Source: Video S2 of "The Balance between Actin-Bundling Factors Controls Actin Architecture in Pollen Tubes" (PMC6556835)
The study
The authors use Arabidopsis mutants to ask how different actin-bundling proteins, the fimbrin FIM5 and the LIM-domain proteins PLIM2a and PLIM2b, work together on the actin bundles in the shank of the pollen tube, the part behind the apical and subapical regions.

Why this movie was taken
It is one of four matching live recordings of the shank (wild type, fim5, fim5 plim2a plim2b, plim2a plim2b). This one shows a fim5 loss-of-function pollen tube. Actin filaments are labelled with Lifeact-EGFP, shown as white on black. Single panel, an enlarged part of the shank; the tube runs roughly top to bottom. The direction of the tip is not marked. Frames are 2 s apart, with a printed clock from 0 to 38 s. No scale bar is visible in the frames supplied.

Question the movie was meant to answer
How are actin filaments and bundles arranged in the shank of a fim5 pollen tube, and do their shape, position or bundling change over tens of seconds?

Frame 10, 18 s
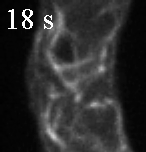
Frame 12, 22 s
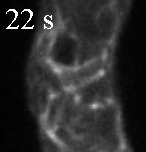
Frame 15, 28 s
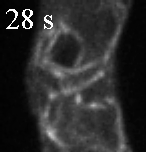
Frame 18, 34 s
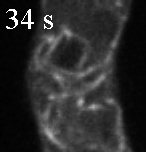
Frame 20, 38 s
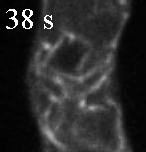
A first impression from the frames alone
Crosswise bundles become nested arcs facing the compartment, as if ploughed by it. Seen: the cross-strand beneath the compartment curves along its lower edge and, by 38 s, forms an arc from flank to flank; the opposite arm lies roughly parallel to it on the far side, and the compartment and net shift toward nearly still lower bundles. Inference: a large body pushed by streaming into a zone of anchored actin could bend bundles crosswise and press them together, giving transverse order mechanically. This matters because crosswise signal is otherwise put down to loss of FIM5. Weak cohesion without FIM5 could be what allows the deformation. Crosswise bundles already present at 0 s argue that this cannot be the whole cause.

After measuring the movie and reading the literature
Mutant pollen-tube actin sags around a dark body
In one pollen tube lacking the actin-bundling protein FIM5 (one event, one movie), two already crosswise actin bundles drift in the same direction below a dark body and the nearer one bows along its edge; whether the body pushes them is untested.

This rests on one event in one cell, the only fim5 movie supplied. The push itself cannot be tested here: there is no organelle label, no depth and no second fim5 tube.

The shank of a pollen tube normally carries actin bundles lengthwise. In this fim5 tube they form a crosswise net. The first reader saw two strands become nested arcs below a dark compartment and suggested ploughing.

Part of that is seen. From 20 to 38 s the nearer strand moves down at 0.46-0.72 px/s and the farther at 0.40-0.80 px/s, against 0.13-0.14 px/s for a bundle below. Walls and lower bundles hardly shift, so it is not drift. The nearer strand bows clearly after 28 s and keeps 3-6 px from the lumen edge.

Other parts fail. The farther strand shows no measurable bow over x=82-98. The two close by only 1-3 px before about 28 s and then keep or regain their spacing, while the gap from the farther strand to the lower bundle closes from 28 to 20 px. Crosswise order rises when the star-shaped hub comes apart, peaks at 26 s and then declines. Sagging crosswise strands already exist at 0-4 s.

The cause stays open. For a net carried along as a whole (about 50%): late on, both strands move about equally, and the nearer one moves more to the right of the lumen than beneath it. For ploughing (about 35%): near-contact, and the nearer strand leads the farther at 20-28 s. Two arguments I first held against ploughing did not survive: a dark pocket is measurable from 4 s, before the left arm moves, and the track of the outer strand beside the compartment fails when run backwards.

Three movies of other genotypes show lengthwise bundles and no such arcs, including beside dim bodies. None shows a body driving into crosswise strands, so they say nothing about FIM5 and the push.

The paper's Figure 3A traces both strands in colour and plots convolutedness and its rate of change. It explains fim5 curving by less rigid, PLIM2-decorated bundles; an earlier paper also inferred lost rigidity. Neither was found to mention a body deforming the net. Figure 3A panel c shows a crosswise mesh over a long stretch of this shank, so local ploughing is unlikely to be its main cause (inference). What is left as new is small: the measured co-motion of two crosswise strands with a dark body, once.

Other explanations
1. Ploughing by the compartment (about 35%). For: near-contact with arc 1; arc 1 leads arc 2 at 20-28 s; slow lower bundles. A dark pocket, 32 grey levels against 44 in the region above, is present from 4 s, before the left arm sets off at about 6-8 s, so onset order does not argue against it. Against: late on, arc 1 moves most at x=78-90 (8.5-9.6 px), right of the lumen for much of the run, and less beneath it at x=70 (5.9 px); no lasting compression between the arcs; crosswise strands precede it. The rightward-spreading lumen could weaken the first of these.
2. Bodies crossing the focal plane, so that strand sections shift without lateral movement (about 10%). For: the lumen appears and widens 12 to 25 px from 16 to 38 s in a single plane or thin projection. Against: arc 1 and arc 2 patches keep match scores of 0.89 or more between frames.
3. Pulling or sliding by myosin, or turnover, independent of any body (about 5% alone; could drive the preferred reading). For: the hub comes apart at 16-20 s. Nothing here isolates it.
4. Drift, splice or compression artefact (under 1%).

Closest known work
Nearest: PMC6556835 (source; opened): same cell; reports curving and lost longitudinal order as an effect of bundling proteins; no large body considered. Left as new: only the measured co-motion of two crosswise strands with a dark body, in one cell.
PMC4892729 (opened, passages): filaments more curved in fim5 subapex and shank; compromised rigidity inferred. Same phenotype and a mechanical reading; no organelle deforming bundles in the passages read.
PMC11211427 (opened, passages): vegetative nucleus movement correlates with the streaming around it, so a large body drifting with cytoplasm in pollen tubes is known; no actin deformation by it in the passages read.
PMC5181587 (opened, passages): vacuole and F-actin interplay in shoot endodermis; remote.
PMC6321563 (opened, passages): review; fim5 disorganisation only.
PMC8015250, PMC7814194 (search abstracts only): actin cables moving the yeast nucleus, the reverse causal direction.

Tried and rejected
Drift or splice: rejected. Progressive pressing together of the arcs: rejected beyond a 1-3 px early closing. Bowing of arc 2: not measurable over x=82-98, although the same movie's arc 1 gives a clear bow. Crosswise order rising with compartment advance: rejected. My own argument that motion precedes the body: dropped, because a dark pocket is measurable from 4 s, missed by the fixed threshold of a check. My argument from the left outer strand moving as far as the arcs: dropped, because forward-backward tracking fails. Automatic lumen-edge reading failed at x=78-86 and was not used there. Arc 2 tracking at x=86 jumps at 36 s and was not relied on. Controls as a pushing test: dim body in fim5 plim2a plim2b and clear regions in WT lie beside lengthwise bundles; not a fair test.

